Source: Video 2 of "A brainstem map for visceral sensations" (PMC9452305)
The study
The authors use in vivo two-photon calcium imaging in anaesthetised mice to study how neurons of the nucleus of the solitary tract (NTS), a brainstem region receiving vagal and other input from the body, respond to stimuli in the gut and upper airway.

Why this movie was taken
It is an example recording with several organs stimulated. Neurons express H2B-jRGECO1a, a red calcium indicator confined to nuclei, from a virus injected in the NTS; it is shown here in grey, so each bright spot is a labelled nucleus, brighter when calcium rises. Stimuli are balloon distension of the stomach, duodenum and jejunum, and water perfused into the larynx; their order and times in the file are not stated. There is one panel, viewed through a window over the dorsal brainstem. Imaging was typically 1.25 volumes per second over a field about 509 µm wide; whether this file keeps that rate and full field is unsure. Depth, orientation and anaesthetic (urethane or isoflurane) are not given.

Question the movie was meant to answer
Which nuclei change brightness during each stimulus, and where in the field are they?

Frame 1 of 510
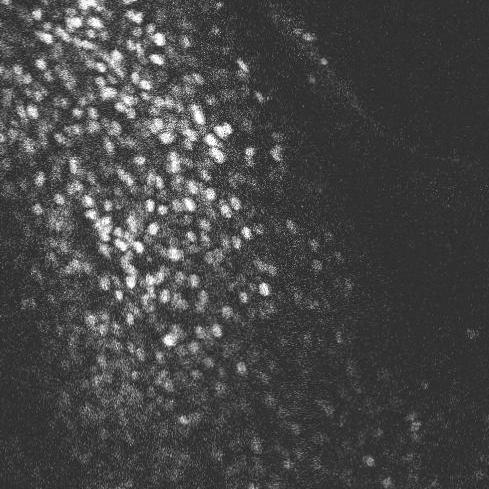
The nucleus of the solitary tract (NTS) is the brainstem's first relay for signals from the internal organs. Vagal sensory neurons, with cell bodies in ganglia outside the brain, carry stretch signals from the stomach and intestine and water-evoked signals from the larynx, and release glutamate onto NTS neurons. When those neurons fire, calcium enters the cell and spreads into the nucleus, where H2B-jRGECO1a brightens. Nuclear calcium rises and falls more slowly than spiking, so each nucleus gives a smoothed, delayed report of firing, but one that is easy to assign to a single cell in crowded tissue. The experiment asks whether stomach, duodenum, jejunum and larynx recruit different neurons, and whether those neurons lie in different places.

Here the labelled neurons form a dense population that thins into scattered, dimmer nuclei on one flank and at one end, probably reflecting both the shape of the NTS and the spread of virus. Nuclei already differ widely in brightness, but one frame cannot separate ongoing activity from indicator expression or depth of focus. No organ response can be identified yet, so this frame serves as a provisional reference, probably before stimulation, for later changes in each nucleus.

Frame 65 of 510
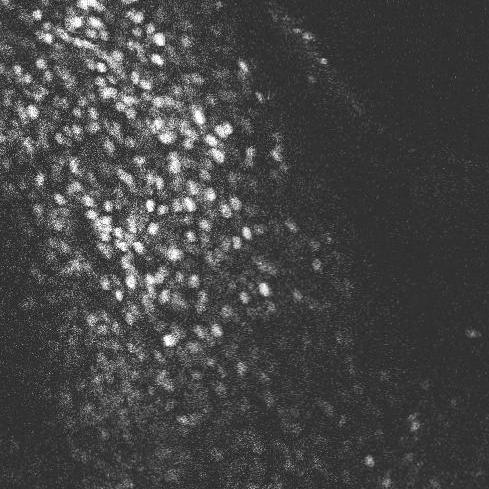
The NTS population stays near its resting state, with no group of neurons visibly recruited together. The same nuclei remain the brightest throughout, including the cluster near the sparsely labelled flank and the chain deeper in the dense population. A few individual nuclei look slightly brighter or dimmer, but these differences are no larger than the flicker between frames; breathing or pulse could also shift nuclei slightly through the focal plane.

This stability suggests that most of the brightness differences between cells are standing ones, set by indicator expression, depth and perhaps resting calcium, rather than brief bursts of firing. Steady tonic firing would also look constant, so a bright nucleus is not necessarily an active one. Either no stimulus has arrived yet, or any input so far has been too weak or too sparse to see here. This supports using the opening as a baseline: a later response should appear as a sustained rise in particular nuclei while their neighbours hold steady.

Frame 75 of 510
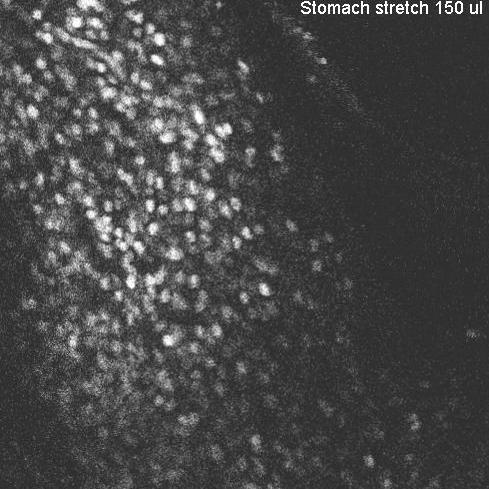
Stomach stretch is starting to recruit a subset of NTS neurons. The on-screen label shows the 150 µl stretch beginning, and within a few frames nuclei that were faint at rest brighten. They lie mostly where the dense population fades toward its dim end and along the margin opposite the sparse flank, with a few scattered beyond. One nucleus near that margin emerges and then brightens further, while the brightest resting nuclei barely change.

From other work, gastric wall tension excites vagal mechanoreceptors, which release glutamate onto NTS neurons; the short lag and gradual rise fit that input plus slow nuclear calcium. A stretch-induced shift in focus could also reveal faint nuclei, although the steady neighbours argue against a large one. Persistence through the stretch and decay after it would settle this.

The dim end therefore reflects more than sparse virus: some neurons there express the indicator but were probably quiet. The label also supports treating the earlier frames as baseline.

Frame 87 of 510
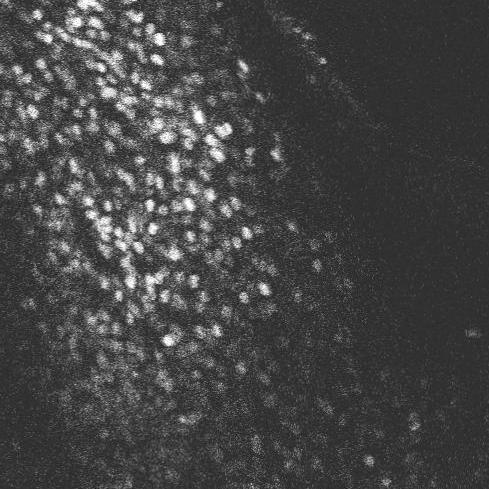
The stretch-recruited NTS neurons are returning toward rest. The label disappears between frames 79 and 81, and the neurons that brightened along the margin opposite the sparse flank and toward the dim end then fade over several frames. One nucleus near that margin is still distinct just after the label goes, then sinks almost into the background, and a nucleus in the dim end also weakens. The diffuse glow around the margin falls too, probably because responding nuclei just out of focus dim together.

The brightest resting nuclei hold steady, including the one next to this fading territory, which argues against bleaching or a general loss of focus. A stretch-linked shift would also reverse, but should do so abruptly; the gradual decline better fits vagal drive ending as gastric tension falls, followed by slow calcium clearance from the nuclei and release from the indicator. This strengthens the earlier reading of a real, spatially biased stomach response.

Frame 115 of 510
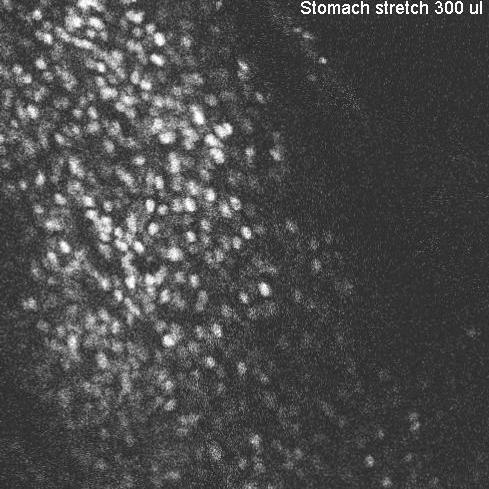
A larger stomach stretch is recruiting the same part of the NTS again, and more of it. The neurons stay near rest after the first response fades, and are still quiet when the 300 µl label appears at frame 110; most of the rise comes three to five frames later. By frame 115, many nuclei along the margin opposite the sparse flank and into the dim end have brightened together, several of them from near the background. The brightest resting nuclei in the dense core, and those toward the sparse flank, change little.

Doubling the volume both adds cells and drives the first ones harder. About 80 nuclei now respond against about 39 at 150 µl, all of the first group are among them, and their own rise is roughly 45% larger. This graded return to one territory fits higher wall tension and more vagal firing, pushing some neurons past threshold. The lag probably combines balloon filling, afferent drive and slow nuclear calcium. The tissue stays in register sideways to a fraction of a pixel, so lateral movement does not explain the rise; a small focus shift could still alter a few nuclei.

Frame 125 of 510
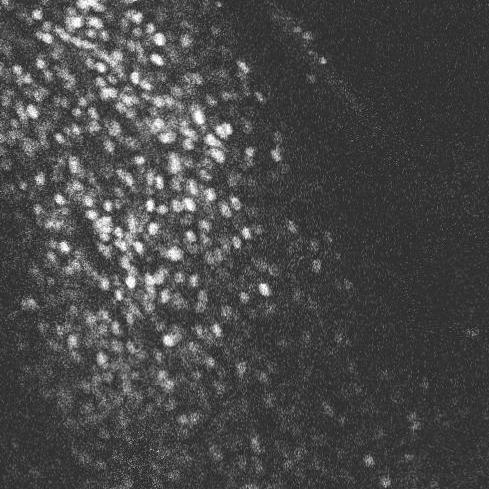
The NTS neurons recruited by the larger stomach stretch hold their response while the balloon is inflated, then begin to relax when it ends. Nuclei along the margin opposite the sparse flank and in the dim end stay raised through frame 120. The label is gone by frame 122, and several then fade: one at the margin that stood out during the stretch is much weaker by frame 125, as are others scattered in the dim end. The bright core nuclei hold steady, so the drop is specific to the recruited territory.

The sustained phase fits slowly adapting vagal tension receptors, known from other work, although slow nuclear calcium could hide some decline in firing. Some nuclei here remain fairly bright, either because calcium is still clearing or because that is their resting level. Two volumes have now produced a rise and fall in the same region, making a chance focus shift less likely as the main cause.

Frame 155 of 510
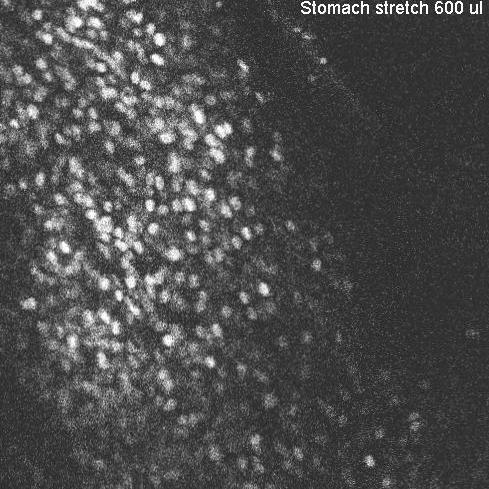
The stomach-responsive NTS neurons first finish relaxing, then are recruited a third time, by the largest stretch so far. Through frame 145 the nuclei along the margin opposite the sparse flank and in the dim end sink toward the background. They remain quiet at frame 150, just as the 600 µl label appears, but many are bright by frame 155. A cluster at that margin and a band where the dense population fades stand out most, with weaker responders scattered further into the dim end. Most bright core nuclei hold steady.

The recovery and re-recruitment suggest that the earlier stretches left the pathway responsive, with no obvious lasting fatigue. The response is also larger in both ways: about 128 nuclei now answer, against about 80 at 300 µl, nearly all of the earlier ones are among them, and those rise about a third more than before. Higher wall tension therefore probably raises vagal firing enough to recruit cells with higher thresholds as well as driving the sensitive ones harder. Some nuclei sharpen or change shape, so slight focus change may contribute, but a third graded rise in the same territory after a quiet interval favours gastric input.

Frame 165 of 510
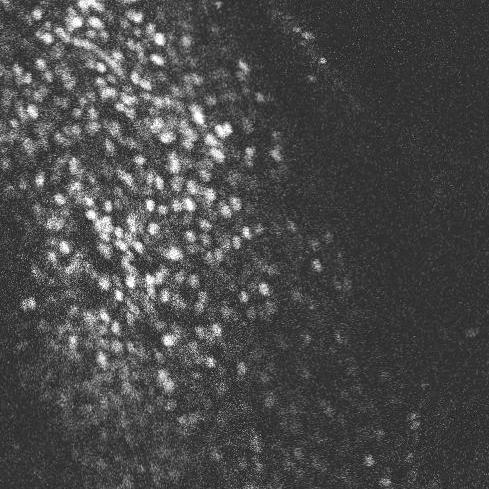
The stomach-recruited NTS neurons stay active while the 600 µl stretch lasts, then relax once it ends. Nuclei at the margin opposite the sparse flank and in the band where the dense population fades remain raised through frame 160. The label is gone by frame 162, and they dim over the next few frames. By frame 165 the responding population has lost about half of its rise: several cells in the dim end have nearly merged with the background, and an elongated group inside the dense edge has weakened, while most bright core nuclei hold steady.

This 600 µl stretch therefore leaves no obvious prolonged firing: these neurons seem to need continuing vagal drive, which probably falls as the balloon empties and gastric wall tension drops. The remaining glow probably reflects calcium still clearing from the nuclei, so firing may have fallen sooner than brightness. Some nuclei also blur, so a small focus shift on deflation could add to the fading, but the steady core argues against it explaining the whole decline.

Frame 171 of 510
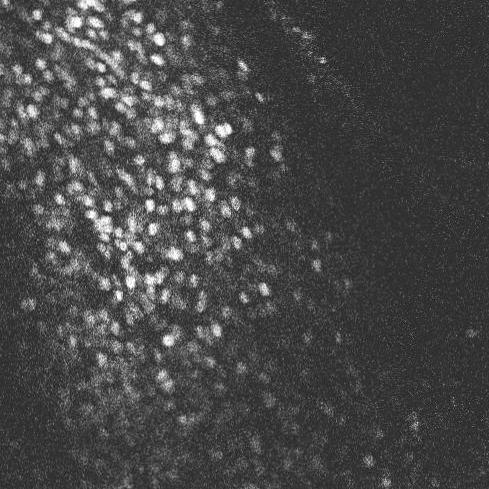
The stomach-recruited NTS neurons keep relaxing after the 600 µl stretch, in a slow tail rather than an abrupt shut-off. The isolated nucleus at the margin opposite the sparse flank dims over successive frames but is still visible, a neighbour along that margin weakens, and several nuclei where the dense population fades sink toward the diffuse background. The bright core nuclei, including one lying right beside these fading cells, hold steady, so the loss remains selective.

If the file keeps the usual 1.25 volumes per second, the decline has now lasted at least about seven seconds since the label vanished. That is probably longer than the indicator's own unbinding takes, so slow nuclear calcium clearance and perhaps a gradual fall in gastric tension or vagal firing contribute. A slight focus change may sharpen some nuclei, but it would not readily produce this steady regional fade. No new group of neurons is recruited, and no new stimulus label appears.

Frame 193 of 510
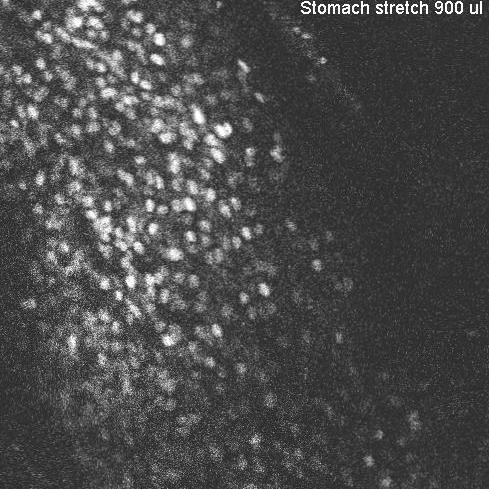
The stomach-responsive NTS neurons complete their recovery and begin a fourth response, now to the largest stretch yet. Through frame 189 the margin opposite the sparse flank and the dim end stay low, without any new recruited group. The 900 µl label appears at frame 190, and by frame 193 one nucleus near that margin has emerged strongly from the background, the haze around it has risen, and several faint nuclei deeper in the dim end stand out.

The population reaches half of its rise three to four frames after the label appears, about three seconds at the usual rate, just as it did at 150, 300 and 600 µl. A bigger final volume therefore does not bring an earlier start, perhaps because the balloon fills through the same early volumes each time; a shared delay in afferent drive and nuclear calcium would also fit. Most bright core nuclei hold steady, yet a few elsewhere dim slightly, so slight tissue movement may contribute. Persistence through the stretch would separate sustained vagal drive from a brief shift.

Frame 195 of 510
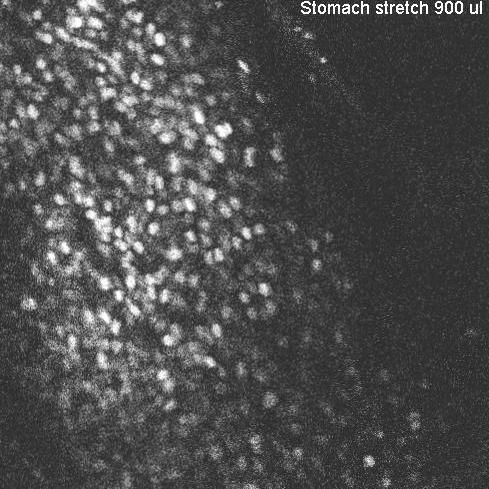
Stomach stretch at 900 µl is drawing in more of the stomach-responsive NTS neurons, so the response begun at frame 193 is building, and by frame 195 it is close to its peak. In the band where the dense population fades, a short row of nuclei and a pair nearer the dim end rise from diffuse haze at frame 193 to distinct bright spots. Nuclei at the margin opposite the sparse flank and an isolated one in the dim end also brighten. The margin nucleus that stood out first has already levelled off and holds, while its neighbours catch up.

Neurons in one territory therefore reach their ceiling at different moments, within two or three frames of each other. Cells with lower thresholds or stronger vagal input probably rise first and the rest join as wall tension mounts, with slow nuclear calcium smoothing each rise. Haze resolving into sharp nuclei could also come from a small focus shift, but the dense core stays in register and nearly constant in brightness, so recruitment explains most of the change. Single new responders outside the usual territory remain less certain.

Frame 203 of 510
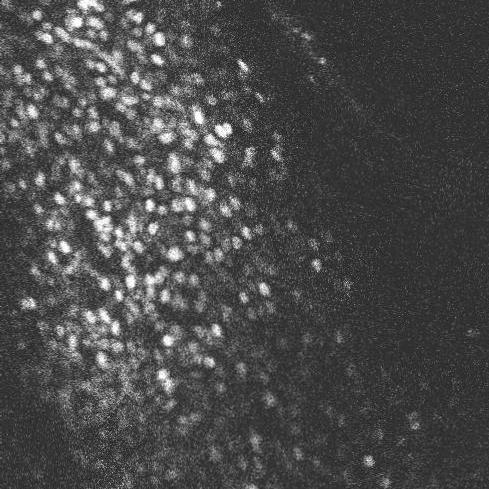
The stomach-recruited NTS neurons pass the peak of their 900 µl response and start to relax as the stretch ends. The label is still on at frame 200 and gone by 201. By frame 203 a pair of nuclei where the dense population fades is nearly lost in haze while a bright cell beside them holds steady, and several dim-end nuclei have weakened. This cell-by-cell selectivity points to falling vagal drive and calcium clearance more than to a wholesale focus change.

The decline starts gently before the label goes. By frame 200 a typical responder has lost about a tenth of its peak rise, and an elongated nucleus inside the dense edge has sunk further. Because the sag is shared across the population, vagal adaptation or the stomach wall relaxing around the balloon is a likelier cause than blurring of single cells. The largest volume also adds little: about 136 nuclei respond against 128 at 600 µl, in the same territory, and the cells common to both rise by the same amount. The response has therefore levelled off, perhaps because wall tension, vagal firing or the indicator is near its limit.

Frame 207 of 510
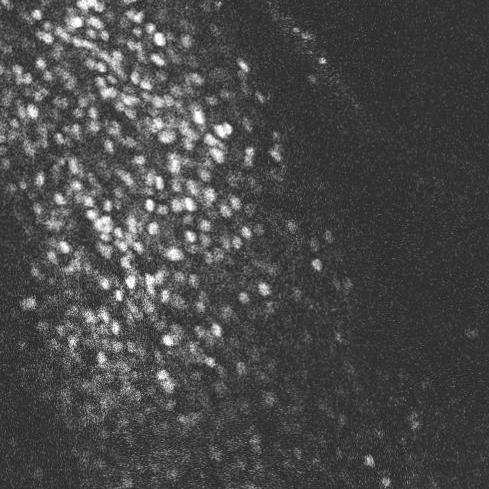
The stomach-recruited NTS neurons continue to relax after the 900 µl stretch, as vagal drive probably falls and nuclear calcium clears. A cluster near the margin opposite the sparse flank dims over successive frames, and another nucleus just toward the dim end loses most of its contrast. Several scattered dim-end nuclei also sink toward the background. By frame 207 the responders keep about 40% of their peak rise. The bright chain in the dense core and a bright cell where the population fades hold nearly steady, so the loss is still selective.

No nucleus toward the sparse flank switches on during the decline. One there had brightened during the stretch itself and stays raised while the other responders fall, so it may clear calcium slowly, keep firing, or sit at a slightly changed depth of focus. The fading cells decline gradually, as expected for calcium clearance. They are not all back to baseline, and even the largest volume leaves no obvious rebound or spread into other neurons.

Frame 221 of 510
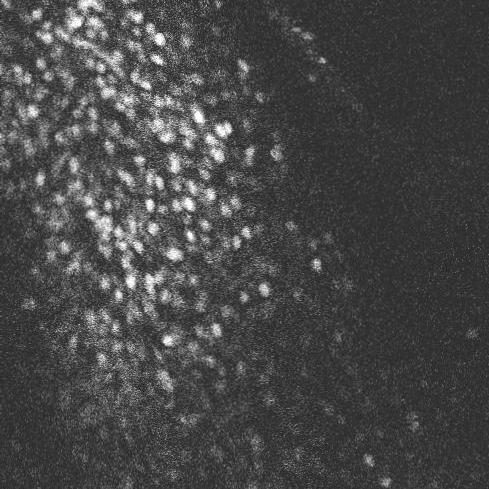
The stomach-recruited NTS neurons come close to rest after the 900 µl stretch, through a slow tail that outlasts the stimulus. The isolated nucleus at the margin opposite the sparse flank weakens step by step to a faint smudge, a second margin nucleus loses contrast, and the cluster beside them sinks into haze. A pair where the dense population fades also dims, while the bright cell near it and most of the core chain hold steady.

If the usual 1.25 volumes per second applies, these cells are still fading about 15 seconds after the label went. Indicator unbinding alone is unlikely to take that long, so slow nuclear calcium clearance, or vagal drive that lingers as the stomach wall relaxes, probably contributes. Some nuclei blur as they fade, so a slight focus drift may exaggerate individual losses. No new label or recruited group appears, so the intestine and larynx remain untested here.

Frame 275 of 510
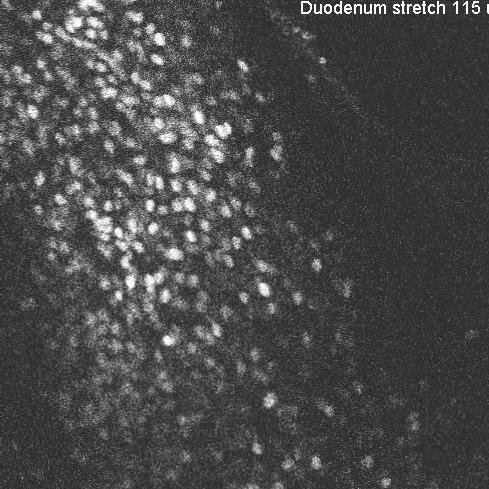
Duodenal stretch recruits a largely different set of NTS neurons from the stomach. The 90 µl label is on by frame 230, with little response yet. Scattered nuclei in the dim end and along the sparse flank then rise within about four frames and peak near 236, before the label goes; by frame 248 they have lost about two thirds of that rise. With 115 µl on at frame 275 many of them return, including two deep in the dim end, and more stand out along the sparse-flank edge of the dense population. About 35 nuclei answer each volume.

The stomach territory at the opposite margin stays low, and an elongated nucleus there is dimmer than at frame 221. Two rises separated by near-quiet make a chance focus shift unlikely, although slight movement may sharpen some nuclei. From other work, partly distinct vagal neurons sense stomach and intestinal stretch, so separate inputs probably contribute; local inhibition could sharpen the difference. The separation is not complete: in the dim end, one of the strongest duodenal responders had also risen, more weakly, with the 600 and 900 µl stomach stretches, so at least some neurons there receive both inputs.

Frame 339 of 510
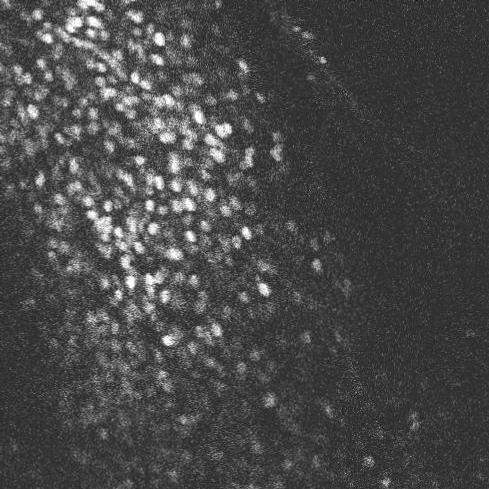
The duodenum-responsive NTS neurons relax only partly, approach rest, and are recruited again. After the 115 µl label goes at frame 280, nuclei deep in the dim end and along the sparse-flank edge keep about half of their rise at frame 286 and come close to rest by 307. With the 140 µl label on at frame 318, many of the same nuclei return, including several deep in the dim end, joined by one just beyond the sparse-flank edge. At 328, with the label off, about 40% of the rise remains, and about a quarter is still there at 339. The bright core holds steady, which argues against a general focus change, and the stomach territory again shows no clear rise.

Three duodenal volumes now recruit one repeatable pattern, which grows: about 53 nuclei answer 140 µl, and the repeat responders rise higher each time. Their decay is no faster than that of the stomach responders. Both groups lose half of their rise about five or six frames after the label, four to five seconds at the usual rate, and the duodenal tail is the longer one, so each stretch begins from a slightly higher level. Slow nuclear calcium clearance could shape both decays, with lingering wall tension adding to the duodenal tail.

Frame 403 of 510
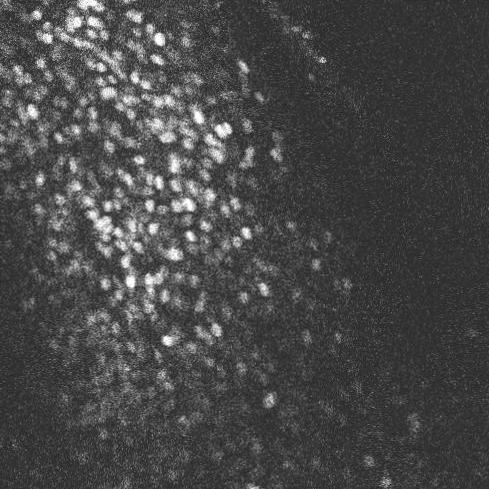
Jejunal stretch leaves most of the NTS silent but drives two neurons in the dim end. At 90 µl, with the label on from frame 350 to 360, the dense core, the stomach territory and nearly all duodenum-responsive nuclei stay near rest; at most one dim-end nucleus rises briefly around frame 354. At 115 µl, with the label on from 390 to 400, that same nucleus climbs clearly from frame 393, holds through most of the stretch and is fading by 403, and another at the far limit of the dim end rises with it. No regional response joins them. A few nuclei near the sparse flank are dimmer than at 339, probably the end of their duodenal recovery.

Both jejunal responders had also answered duodenal stretch, so some NTS neurons probably pool input from neighbouring lengths of intestine. The same 90 and 115 µl recruited about 35 neurons each from the duodenum, so the pathway was probably still responsive. Jejunal vagal drive may be weaker, its wall tension lower at these volumes, or its target neurons at another depth.

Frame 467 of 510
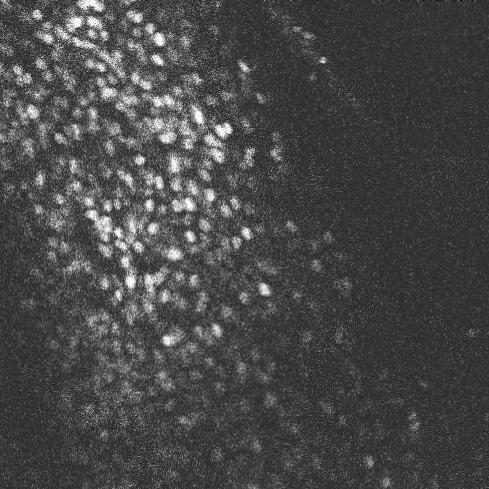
Jejunal stretch at 140 µl recruits a small set of NTS neurons, larger than at the lower volumes but still sparse. The dim-end nucleus that answered 115 µl fades by frame 414, then brightens again from about 433 with the 140 µl label on, and the nucleus at the far limit of the dim end follows the same course. About ten more join weakly, mostly in the dim end and along the sparse-flank side, including one out on the sparse flank that had answered no earlier stretch. Most have faded or are fading by 450, and they are near rest by 467.

Two rises tied to stretches fit vagal drive better than chance focus drift. Most of these neurons, about ten of twelve, had also responded to at least one duodenal stretch, so the jejunum seems to drive mainly a subset of the duodenal population rather than a territory of its own. The dense core and the stomach territory show no matching rise, and even 140 µl evokes far less than the same volume did in the duodenum. Fewer jejunal afferents reaching this plane, or lower wall tension, could explain that.

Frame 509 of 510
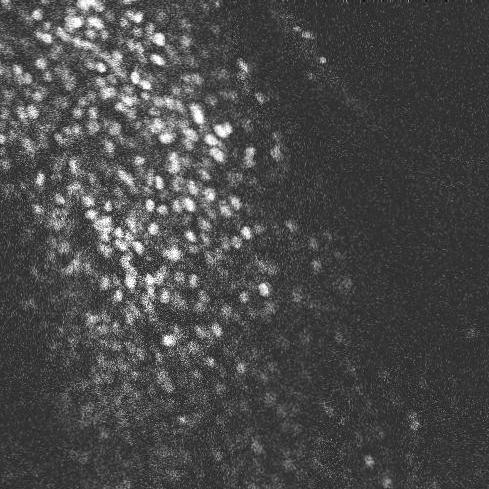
Water in the larynx recruits a compact cluster of NTS neurons largely away from the gut territories. With the 100 µl label on from frame 470 to 480, about seven nuclei brighten within some four frames, grouped at the margin opposite the sparse flank toward the end away from the dim zone. They include one that was already bright and several that were faint. A separate nucleus on the sparse-flank side rises strongly too; it had also answered the 140 µl duodenal stretch, so it probably receives more than one input. The dim end, which held many gut responders, shows almost no matching rise.

From other work, water in the larynx excites superior laryngeal afferents and triggers swallowing (PMC13319780), so a separate NTS input for airway protection is plausible. The response outlasts the label: most cells are still raised at 488, half of the rise is lost about ten frames after the label, and one cluster nucleus stays high to the end. Water lingering in the larynx, or continuing reflex activity, may prolong the drive. This is a single trial, and a slow focus change brings the core slightly brighter and sharper by 509. That cannot explain a cluster that rises with the stimulus and mostly falls while the core brightens.

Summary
NTS neurons receive organ signals through vagal and related sensory fibres, and nuclear calcium gives a delayed, smoothed report of their firing. Times assume 1.25 volumes per second.

The population was stable until stomach stretch at 150 µl (frame 75, about 60 s). Neurons along the margin opposite the sparse flank and into the dim end then brightened, and faded once the stretch ended. They responded again at 300, 600 and 900 µl (frames 115, 155 and 193; about 92, 124 and 154 s), in growing numbers: about 39, 80, 128 and 136 of roughly 410 nuclei. A faint tail lasted about 15 s after the last stretch.

Duodenal stretch (90, 115 and 140 µl; frames 239, 275 and 318; about 191, 220 and 254 s) recruited a different pattern of about 34, 35 and 53 nuclei, deep in the dim end and along the sparse-flank edge. Jejunal stretch at the same volumes (frames 350–440, about 280–352 s) recruited none clearly, then two, then about 12. Laryngeal water (frame 474, about 379 s) raised a compact cluster of about seven nuclei at the end away from the dim zone, plus one on the sparse-flank side. Most bright core nuclei held steady throughout the gut stretches.

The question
The movie largely answers this. Each stomach and duodenal pattern returned with repeated stretches and decayed between them, and unstimulated periods before the first stretch gave no responders. A nucleus at the stomach margin is distinct at 125 and 193 but not at 1, 275 or 509, while several deep dim-end nuclei stand out at 275 and fall by 509. The territories meet in the dim end: of about 110 repeat stomach responders and 39 repeat duodenal responders, about seven are shared. The jejunum drives mainly a small part of the duodenal population (403, 435). The laryngeal cluster (474–488) is spatially separate but is a single trial. The image stays in register sideways; slow focus drift means that lasting changes in single nuclei are less secure than timed rises.

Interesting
Stomach responses grow in both cell number and size up to 600 µl, then level off: cells answering both 600 and 900 µl rise equally. Wall tension, vagal firing or the indicator may be near its limit. Confidence is high for the growth and moderate for the plateau, since volumes were only tested in rising order. Recording balloon pressure and vagal firing together, with volumes shuffled, would separate these.

The jejunum evoked far less than the duodenum at matched volumes. Its afferents to this plane may be fewer, its wall tension lower, or its targets deeper. Confidence is high for the difference in this animal and low for the cause, since organ order was fixed. Randomised order, matched pressures and imaging other depths would test it.

The brightest core nuclei barely responded to gut stretch, whereas many responders were faint at rest. Bright cells may serve other inputs, fire tonically or simply express more indicator, and some sit close to the display's ceiling, which would shrink their rises. Confidence is moderate for the pattern and low for the cause. A calcium-insensitive nuclear marker, nutrient or cardiovascular stimuli, and silencing of firing would help distinguish these.

